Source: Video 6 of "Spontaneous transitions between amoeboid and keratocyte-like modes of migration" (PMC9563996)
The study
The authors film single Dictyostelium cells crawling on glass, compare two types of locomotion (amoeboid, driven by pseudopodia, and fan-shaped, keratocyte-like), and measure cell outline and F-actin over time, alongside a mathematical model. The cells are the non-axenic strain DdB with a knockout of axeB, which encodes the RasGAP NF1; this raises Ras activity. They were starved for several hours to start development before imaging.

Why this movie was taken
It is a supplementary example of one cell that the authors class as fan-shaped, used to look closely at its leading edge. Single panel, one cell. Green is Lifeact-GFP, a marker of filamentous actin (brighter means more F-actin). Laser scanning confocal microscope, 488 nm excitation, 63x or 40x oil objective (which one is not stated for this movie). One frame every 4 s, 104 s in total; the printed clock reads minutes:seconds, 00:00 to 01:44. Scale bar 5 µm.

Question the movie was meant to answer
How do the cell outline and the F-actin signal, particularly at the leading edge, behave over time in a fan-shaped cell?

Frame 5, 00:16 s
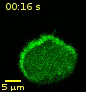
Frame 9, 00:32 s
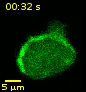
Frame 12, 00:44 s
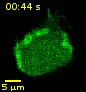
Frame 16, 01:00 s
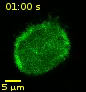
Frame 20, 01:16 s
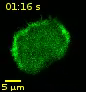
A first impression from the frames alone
A fan-shaped cell extends a lobe with weak Lifeact signal and no dense rim, and the F-actin band opens beneath it. Seen: a lobe appears by 00:28 and reaches about 5-6 µm beyond the old edge by 00:36. Its signal is about half that of the cell interior, and it never gains the dense F-actin edge that lines the rest of the front. The band is still present, though diffuse, at its base at 00:32 and is open at 00:36, after most of the outgrowth. Known: Dictyostelium blebs usually expand in under a second and rebuild a cortex within seconds (PMC5051935), and neither fits well. Inference: this may be a thin adherent sheet or a hybrid protrusion that begins through or over the band and then locally dissolves it. The fastest protrusion in the movie is therefore the one with least visible F-actin, and the fan absorbs it. A thin or out-of-plane lobe would also look dim.

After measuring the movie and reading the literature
Dim front lobe on a fan-shaped amoeba
A broad, gliding amoeba briefly pushes a faint lobe out of its bright actin front, which opens there as the lobe grows; the authors already show this event, and the faintness may only mean that one optical slice catches little of the lobe.

What cannot be tested comes first: these files have no volume marker, no z-stack, 4 s frames and no perturbation. Whether the lobe lacks F-actin, or what drives it, is therefore untested.

The event itself is real (one cell, one event). From 24 to 44 s the highest point of a fan-shaped Dictyostelium cell moves outward at 0.3-0.7 um/s, while the neighbouring front advances at about 0.1 um/s. The lobe has 0.4-0.65 of the interior signal and no brighter margin. Control sectors of the front show no such dim fringe.

The actin ridge opens beneath it: base/flank brightness is 1.03 before, 0.66 during and 1.03 after. Weakening is plain by 32 s, when about half of the reach has been made, so opening overlaps outgrowth and cause cannot be read from order.

In other movies I measured five dim lobes chosen by eye, two in Video 3 and three in Video 7. The ridge weakens in both Video 3 events (0.72, 0.68) and in none of the three in Video 7, where no ridge stood out beforehand. Video 1 is mixed: only 6 of 18 scan hits were dim, and some come from amoeboid-like shapes. Nothing here gives a frequency.

Lobes often look cut off from the body: 3 of 5 frames in the main movie, 17 of 18 in Video 3, 9 of 15 in Video 7. This suggests that they are thin or partly out of the slice, although a thin waist would look the same. A fixed filament and a stationary tip suggest contact with the glass. The interior is also a biased reference, because an actin wave covers the ventral side of fans. I favour an ordinary small fan-edge protrusion, thin or partly out of plane (about 50%). Successive blebs (20%), an in-focus pseudopod (15%) and a truly actin-poor sheet (15%) remain. Blebs in PMC5051935 appear in under a second, which fits poorly.

The source paper already has this. Supplementary Figure S4 shows this event; its text describes the wave breakup and healing and leaves pseudopod or bleb open. S4D plots the dim bulge and the interrupted edge, and S5A panel b shows a similar lobe in Video 7. What is left is small: brightness numbers, the overlap in time, and the observation that the band elsewhere keeps its excess during frames 8-11 and falls only at frame 14, which gives no support to a cell-wide drain during growth but leaves local competition open.

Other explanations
1. Bleb or successive small blebs, about 20%. For: rimless filling at 32-36 s, a residual band at its base at 32 s that then vanishes like a scar. Against: PMC5051935 describes blebs appearing in under 1 s with cortex rebuilt quickly; here reach grows over five frames and no new bright edge forms. 4 s frames cannot exclude successive blebs.

2. Ordinary F-actin pseudopod in focus, about 15%. For: steady growth, filaments. Against: no bright tip, whereas amoeboid cell ends in Video 3 frame 1 peak at 245-250 (peak only, different state).

3. Truly F-actin-poor adherent sheet or hybrid (first reader), about 15%. For: dimness, stationary fibre. Against: no thickness correction, filaments present, islands.

4. Competition for actin (the authors). For: base/flank falls to 0.66, 0.72 and 0.68 in the main and two Video 3 events and recovers to 0.99-1.03. Against a cell-wide drain: band excess outside the sector stays 15,000-15,500 in frames 8-11, dips to 13,300 at 12, returns to 14,800 at 13 and falls to 9,100 at 14 as the lobe shrinks. That later fall could still be a delayed effect; local competition stays open.

5. Display or compression artefact: made unlikely by control sectors and repetition.

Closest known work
Nearest: PMC9563996 (opened, source). Same cell, same event, band breakup and pseudopod/bleb ambiguity. Left as new: only the brightness numbers, the overlap in time, and unremarked similar lobes in Videos 3 and 7.

PMC5051935 (passages read): confined Dictyostelium blebs, almost devoid of F-actin with a scar; differs in sub-second growth and quick cortex rebuilding.

PMC8666840 (passages read): fan-shaped, oscillatory and amoeboid Dictyostelium with actin waves; no dim front lobe in the passages returned.

PMC13064307 (abstract opening only): coronin-null clear front zone, not free of filaments; a caution. PMC5800805 (abstract only): SCAR/WASP needed for pseudopods and blebs.

Flemming 2020, Ecke & Gerisch 2019 and Tyson 2014, cited by the authors here, were not found in the search and not read.

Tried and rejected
Bleaching, saturation, drift, splicing: rejected. 'Outgrowth first, then opening': not supported, they overlap. Cell-wide actin drain during growth: not seen.

My earlier inference that opening is not obligatory, drawn from one profile (Video 3 frame 381, body signal 130-135 before the gap), is withdrawn: averaged over 10 frames that event does weaken at its base.

Failed or weak: a check crashed; the amoeboid ratios of a check are unusable in narrow cells; the 'middle' value in a check missed the cell. In Video 1 the scan also caught amoeboid-like shapes (frames 170-179) and one narrow lobe at ratio 0.49-0.68 (frames 244-247). Video 3 frames 429-436 are mostly filaments, not a lobe, so scan totals overcount lobes.

